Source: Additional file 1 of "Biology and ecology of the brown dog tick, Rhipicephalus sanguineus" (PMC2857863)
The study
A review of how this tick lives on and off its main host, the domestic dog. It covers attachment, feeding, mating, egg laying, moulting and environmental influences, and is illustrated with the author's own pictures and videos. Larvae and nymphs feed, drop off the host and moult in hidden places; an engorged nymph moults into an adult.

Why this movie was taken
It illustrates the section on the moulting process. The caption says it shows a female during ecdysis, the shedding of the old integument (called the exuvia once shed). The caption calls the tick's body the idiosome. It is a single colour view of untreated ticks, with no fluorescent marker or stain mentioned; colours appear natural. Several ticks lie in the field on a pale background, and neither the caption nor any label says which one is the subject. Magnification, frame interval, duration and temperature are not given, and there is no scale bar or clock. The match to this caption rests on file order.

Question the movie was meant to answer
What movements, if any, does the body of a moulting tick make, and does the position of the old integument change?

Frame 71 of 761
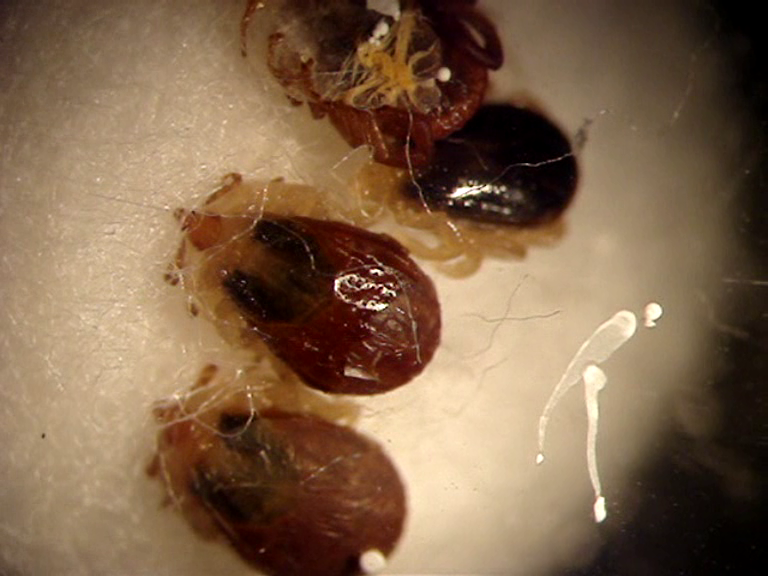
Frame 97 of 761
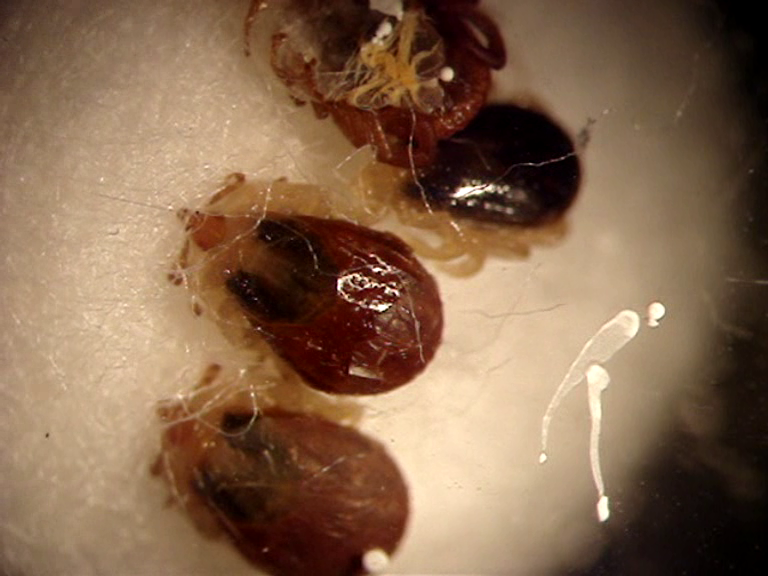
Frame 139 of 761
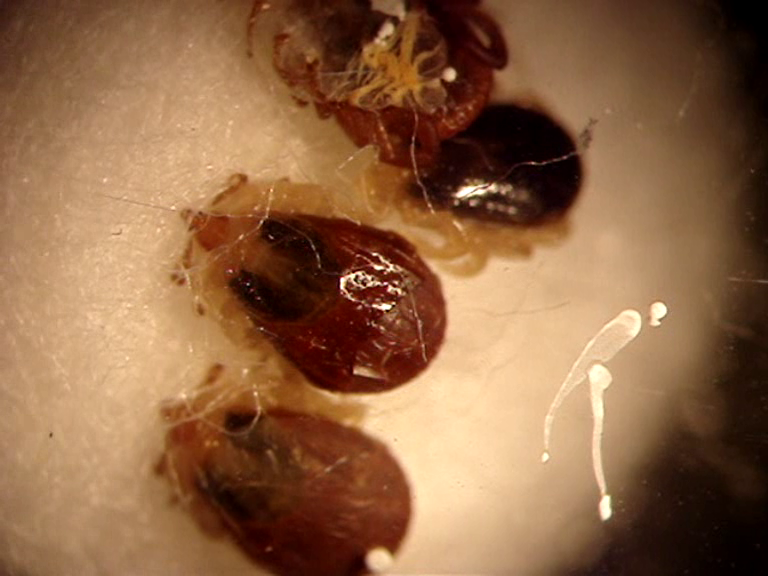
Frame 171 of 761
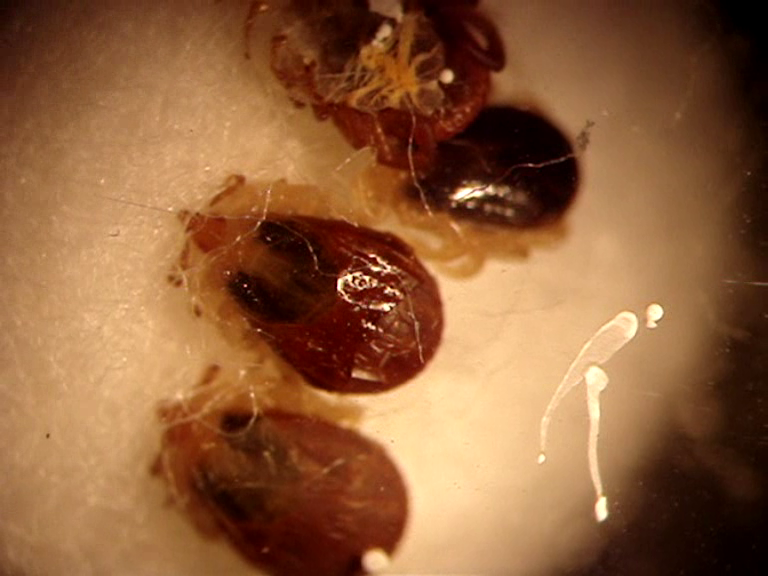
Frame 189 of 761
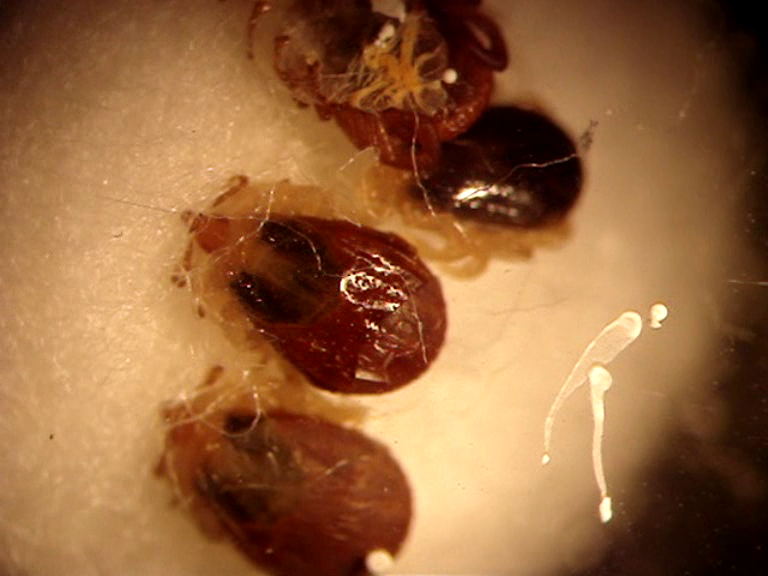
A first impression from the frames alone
The rear creases ratchet tailward during recovery, not during the push. After each of the first three strokes the creases step slightly headward, then slip tailward, stop and keep the gain, totalling 3 to 5% of body length by the end. The main slips fall at about 71-189, 305-400 and 585-720. Gain in the relaxation phase is unexpected if each push directly drives the shell off. A stick-and-slip mechanism, where the stroke breaks adhesion and refilling carries the layer, is inference.

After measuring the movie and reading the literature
Moulting tick's old skin slips between tail bulges
In one filmed moulting tick, a creased layer that is probably the old skin slid back over the rear in three steps, slipping slightly the wrong way at each tail bulge and gaining ground only afterwards.

Three things first. Which skin layer carries the creases, and which phase of the movement is powered, cannot be tested on this film. The other two movies could not test repetition (0 of 2). Everything below is one tick and three full cycles.

The source author filmed this tick to show regular peristaltic waves with the old skin slipping off backwards. The first reader added that the slip does not occur during the push of the tail. The pixels bear that out. After registration on static landmarks, a bright facet among the rear creases ended 13-14 px tailward, about 5% of body length, whichever of eight other reference points was used. In 3 of 3 cycles it lost about 1 px while the tail bulged and gained 5.3-5.8 px otherwise; from peak to trough the reverse steps are 1.7-1.8 px. Three cycles are few, other trackers give 9-14 px for different creases, one method read only 7-8 px for the facet, and the upper facet moved just 2 px.

What slides? The pale sheet withdraws from dark, glossy cuticle. Of 12 spots its edge crossed, 10 darkened; of 10 controls, none did, although the spots were chosen by eye. Fixed dots ahead of the edge stayed put. The front of the old skin sliding over the new one fits best. A wetting front under an intact shell fits less well, because crease shapes travel and new glints appear, but it is not excluded: the rear outline hardly advances.

Is gain outside the stroke surprising? Only if the tail bulge is the push. On the lower flank, swelling follows the tail bulge and runs forward in 3 of 3 cycles where the edge is sharp; on the upper flank no travel is seen in any cycle. Slip accompanies the wide state, yet not the rate of widening (r = 0.01). A forward-running wave hauling old cuticle backward is known in a moth, so what looks like recovery may be the working half of the cycle. Passive slip after broken adhesion remains possible; neither is shown.

The source reports the waves and the backward slip in its caption, while its text says forward. Figure 7, its only moulting figure, has stills. What is left as new is the reverse step, its size and its phase in one animal. This is a tidy refinement of a known mechanism. Ink dots on both layers, a clock and several ticks would decide the rest.

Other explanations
1. Passive stick-slip, as first written (stroke breaks adhesion, refilling carries the layer). For: a reverse step precedes every gain, 3 of 3. Against: nothing in the movie shows adhesion, filling or passivity. About 25%; not separable from an active wide phase here.
2. Wetting or air-gap front under an intact outer shell. For: the overlying fibre end moved only about 2 px and the rear outline about 0; spots darkening would also fit. Against: crease shapes travel with the edge (match >=0.85) and new specular glints appear. About 12%.
3. Moving reflections only. For: the glint cluster flickers with each stroke. Against: matte creases and ring move with the facet, while the cluster stays put. Under 3%.
4. Camera drift or whole-tick motion. Against: eight references agree. Under 2%.

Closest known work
Nearest: PMC2857863 (opened): same movie, peristaltic waves and backward slip. New here: size per cycle, the reverse step, and the phase, in one tick.
PMC8950211, diamondback moth (opened in passages): anterior-directed peristalsis propels old cuticle backward. Same principle; differs in animal, and the passages give no slip timing within a wave.
PMC10490126, lone star tick ecdysis neuropeptides (opened in passages): candidate hormones; no skin movement in those passages.
PMC5394484, locust (queried, no matching passage).
Seven searches listed no title or opening describing the timing of exuvial slip in ticks; older tick literature outside open PMC was not reachable.

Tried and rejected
Fixed template on the crease net (match down to 0.43, dropout near frame 620) was replaced by updated templates. Dense flow under-read the facet. Outline rays at -40 and -60 degrees jumped edges and were dropped. The lower-flank station at axial 160 locked on a wrong, faint edge and was excluded; stations 100 and 130 are faint and not used for the wave claim. S3 dots were dust; S2 balloon tracking failed. My first report rested uncovering on one spot and gave the forward wave from one stretch of outline; both were retested and the active-push probability was lowered because the upper flank does not show travel. No frame rate or scale is known, so no seconds or millimetres are given.

